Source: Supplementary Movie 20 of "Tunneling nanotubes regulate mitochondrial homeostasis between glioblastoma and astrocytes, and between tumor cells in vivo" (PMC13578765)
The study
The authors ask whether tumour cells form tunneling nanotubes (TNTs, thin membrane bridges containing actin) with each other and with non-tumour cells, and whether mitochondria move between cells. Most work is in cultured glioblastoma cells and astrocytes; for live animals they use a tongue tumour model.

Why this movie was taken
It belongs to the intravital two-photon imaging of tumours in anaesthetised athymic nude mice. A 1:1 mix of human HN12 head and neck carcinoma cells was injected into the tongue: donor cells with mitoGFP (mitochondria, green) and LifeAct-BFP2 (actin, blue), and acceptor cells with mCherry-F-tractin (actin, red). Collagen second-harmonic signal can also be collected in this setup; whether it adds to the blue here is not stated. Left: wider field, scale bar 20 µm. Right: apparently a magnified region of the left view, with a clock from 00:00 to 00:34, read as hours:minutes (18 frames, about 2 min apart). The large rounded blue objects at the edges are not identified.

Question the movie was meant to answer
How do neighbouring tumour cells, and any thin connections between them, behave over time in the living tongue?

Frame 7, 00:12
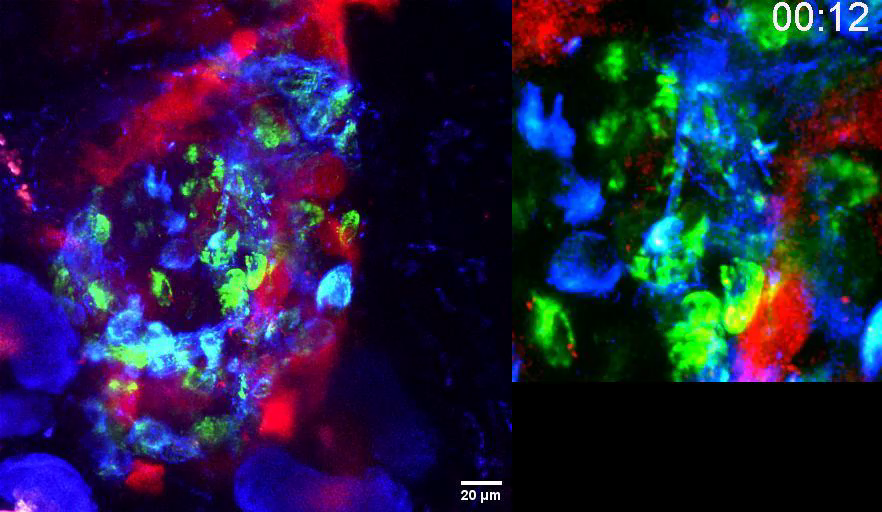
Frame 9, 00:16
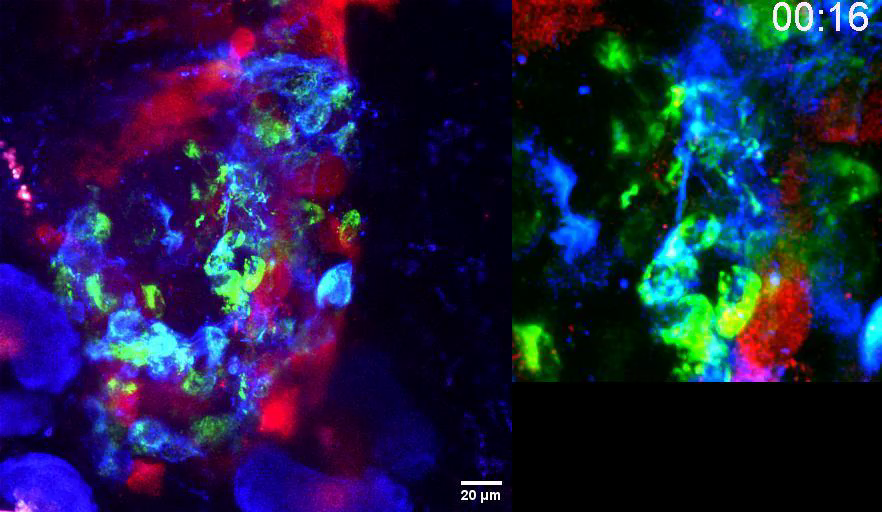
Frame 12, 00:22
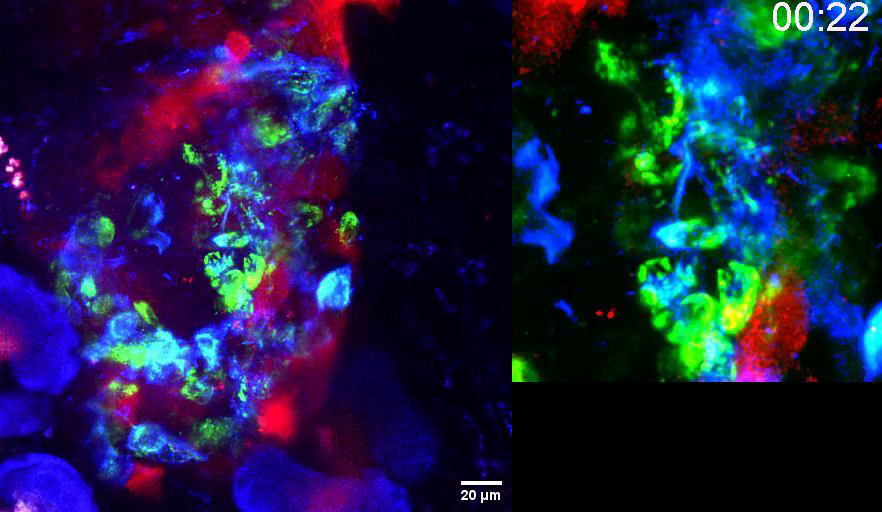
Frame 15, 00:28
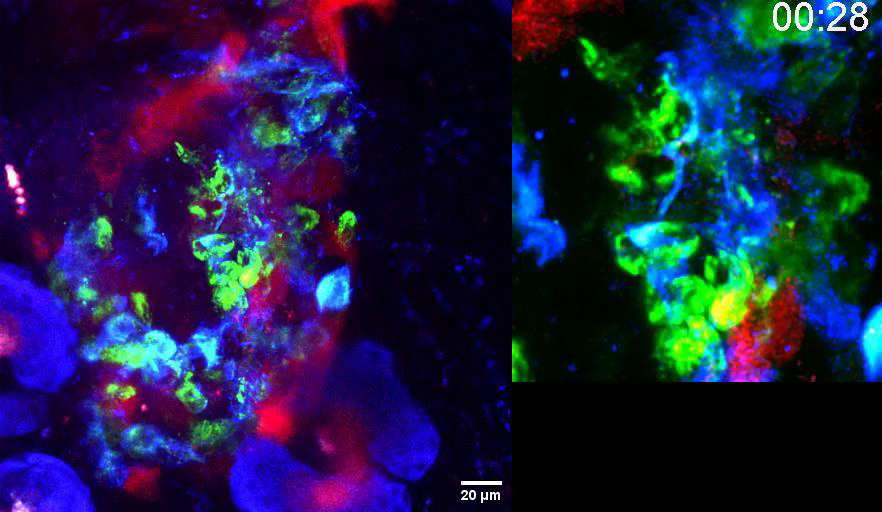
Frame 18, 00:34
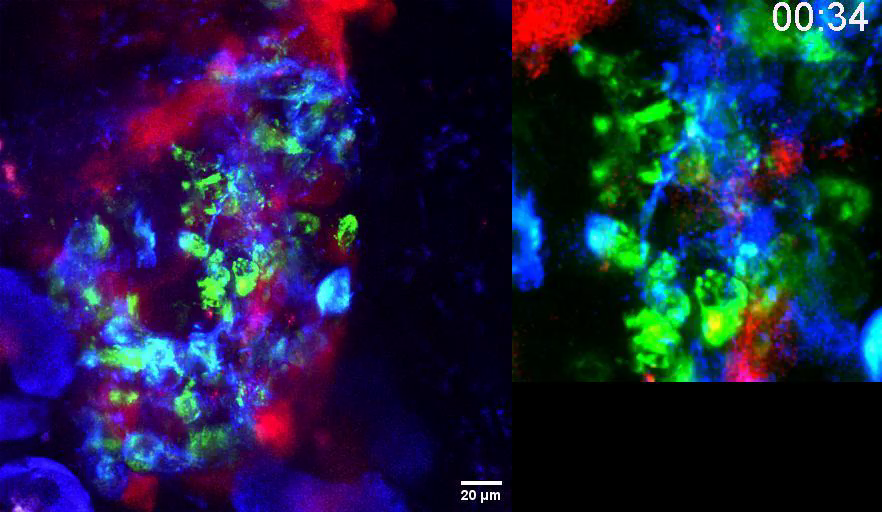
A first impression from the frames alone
Candidate bridge may begin as two parallel threads that merge, then behaves as a hinged, branched cable. Seen: at 00:10 the upper part of the strand looks split into two nearly parallel LifeAct threads above the tapering donor body. From 00:12 to 00:16 one straight strand dominates, with a finer side branch that can be followed until about 00:24. The strand then bows, its upper end kinks into a thicker S-shaped process (about 00:26-00:30), and it straightens again by 00:32-00:34 as its lower end is displaced. Known: in cultured neuronal cells a tunneling nanotube can be a bundle of thinner individual tubes, and adhesive protrusions can zipper together. Inference: the strand could form by zippering of two contacts stretched as donors separate, with slack and retightening following its partner's position. Bundle assembly in a living tumour would be worth documenting. Resolution and focus are limiting.

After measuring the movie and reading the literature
Forked tumour-cell bridge becomes one hinged strand
In one place in one living mouse tongue tumour, a short forked actin link between two separating cells appears in a single time point, looks like one strand two to four minutes later, and then swings at an elbow near its top while it lengthens; the movie cannot show whether the two prongs zipped together.

First, the limits. This is one event in one movie, and the fork is well resolved in 1 of 18 frames. The tests that would decide how two prongs became one strand (depth, membrane, tube count, tension) cannot be run on this file.

Two donor tumour cells in a mouse tongue pull apart and stay joined by an actin-rich link. The paper presents this movie as bridge formation by cell dislodgement. The first reader proposed two parallel threads that zip together, then a hinged, branched cable.

The fork is real. At 00:10 two prongs are 2.0-2.2 µm apart with a dark gap between them, and both panels show it. One fixed criterion finds it in 13 of 23 rows at 00:10 and in 2 of 384 rows later. The prongs are not parallel: they spread from one node to opposite flanks of a tapered body. By 00:12 only a weak doublet remains in two sampled rows and none meets the criterion. Over that interval the body's upper edge drops about 6.5 µm.

Two results go against a simple story of a stretched contact. The link is weak at 00:08, just before the fork (bottleneck 55 against 170 at 00:10), so unbroken contact is not shown, and new contact or a focus change stays possible. The narrowing itself falls between frames.

The later hinge is better supported. Background moves at most 2.2 px per step while the body travels much further overall. The contour-to-distance ratio rises from 1.05 to 1.24 and returns to 1.04, robust to 3 px landmark error in at least 98% of draws. But the strand below the elbow is nearly straight in all four frames tested (1.00-1.03), and the ends coming closer holds in only 74% of draws. So it is mainly a straight strand swinging at an elbow, then lengthening, rather than a cable going slack. The branch split point moves about 3 µm down and partly back, which is not steady zipping. At 00:34 the foot may no longer sit on the same body.

I favour narrowing of a forked or tapered contact, at about 50%. One of four other movies, Movie 19, shows a comparable sheet narrowing under a stalk; Movies 18 and 3 show single threads. Loss of one prong, depth overlap and true zippering remain open. Bundles are known from cryo-EM in culture, but their tubes are far too thin to count here. Fig. 7 could not be opened. Raw z-stacks of frames 4-8 are the deciding test.

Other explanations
1. One prong detaches or retracts, the other persists: about 20%. For: the right prong aligns with the later strand; spur on the frame 8 strand; 0 of 37 strong double rows in frame 7. Against: weak frame 7 doublet.
2. Zippering or bundling of two separate tethers: about 12%. For: dark gap; similar summed signal 1770, 1715, 1629 in frames 6-8 (clipped and filtered, weak); bundles known in culture. Against: fork in one frame only, no intermediate, junction moves down then back, tubes about 0.1 µm cannot be resolved.
3. Depth overlap or focus change: about 15%. For: weak link in frame 5 then strong in frame 6; other in vivo panels are described as maximum projections, depth not recoverable here. Against: coherent frames 6-8, background correlation 0.91-0.95 for the wide field.
4. Collagen second harmonic: about 2%. Against: it lengthens, swings, has green-channel signal and ends on moving cells. No separate SHG channel in this movie.
5. Rigid field shift: excluded as main cause. Compression or noise: unlikely (2 of 384 control rows).

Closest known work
Nearest: PMC13578765 (source, opened): the same event, reported as dislodgement; separately, tube bundles up to about 1 µm by cryo-EM in culture. Left as new: only the description of one forked start, moving branch point and hinged elbow.
PMC6341166 (opened, passages): cultured-cell TNTs are bundles of 2-11 tubes joined by N-cadherin-labelled linkers, sometimes braided; EM, bundles 145-700 nm, much thinner than this 1.6-2.9 µm strand.
PMC13237313 (opened, passages): review; braiding of tubes that run over each other is a hypothesis; both formation modes seen in zebrafish gastrula.
PMC9030013 (opened, passages): mesothelioma TNTs on fibres form as cells move past each other and stretch; thick ones have tapering bases.
PMC5357912 (opened, passages): nanotubes drawn out as touching cells part, 95.4% in controls.
PMC6627088 (opened, passages): review of the same two formation modes.
PMC7226329 (opened, passages): review; tumour microtubes in vivo branch and are 1-2 µm thick, so this strand may not be a nanotube.

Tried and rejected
Peak counting along a traced strand found no double peaks even in frame 6; it failed its positive control and was replaced by row-by-row peaks and a fixed criterion with later frames as control. Automatic contour mixes in a changing upper endpoint; fixed landmarks with jitter were used. A first body track was cut off by the print limit and redone. Summed intensity is not proof of merging. Slack in the cable: rejected as main description after the part below the elbow proved nearly straight. Searches for Y-shaped nanotube mergers returned mostly unrelated papers, so absence in print is weakly tested.

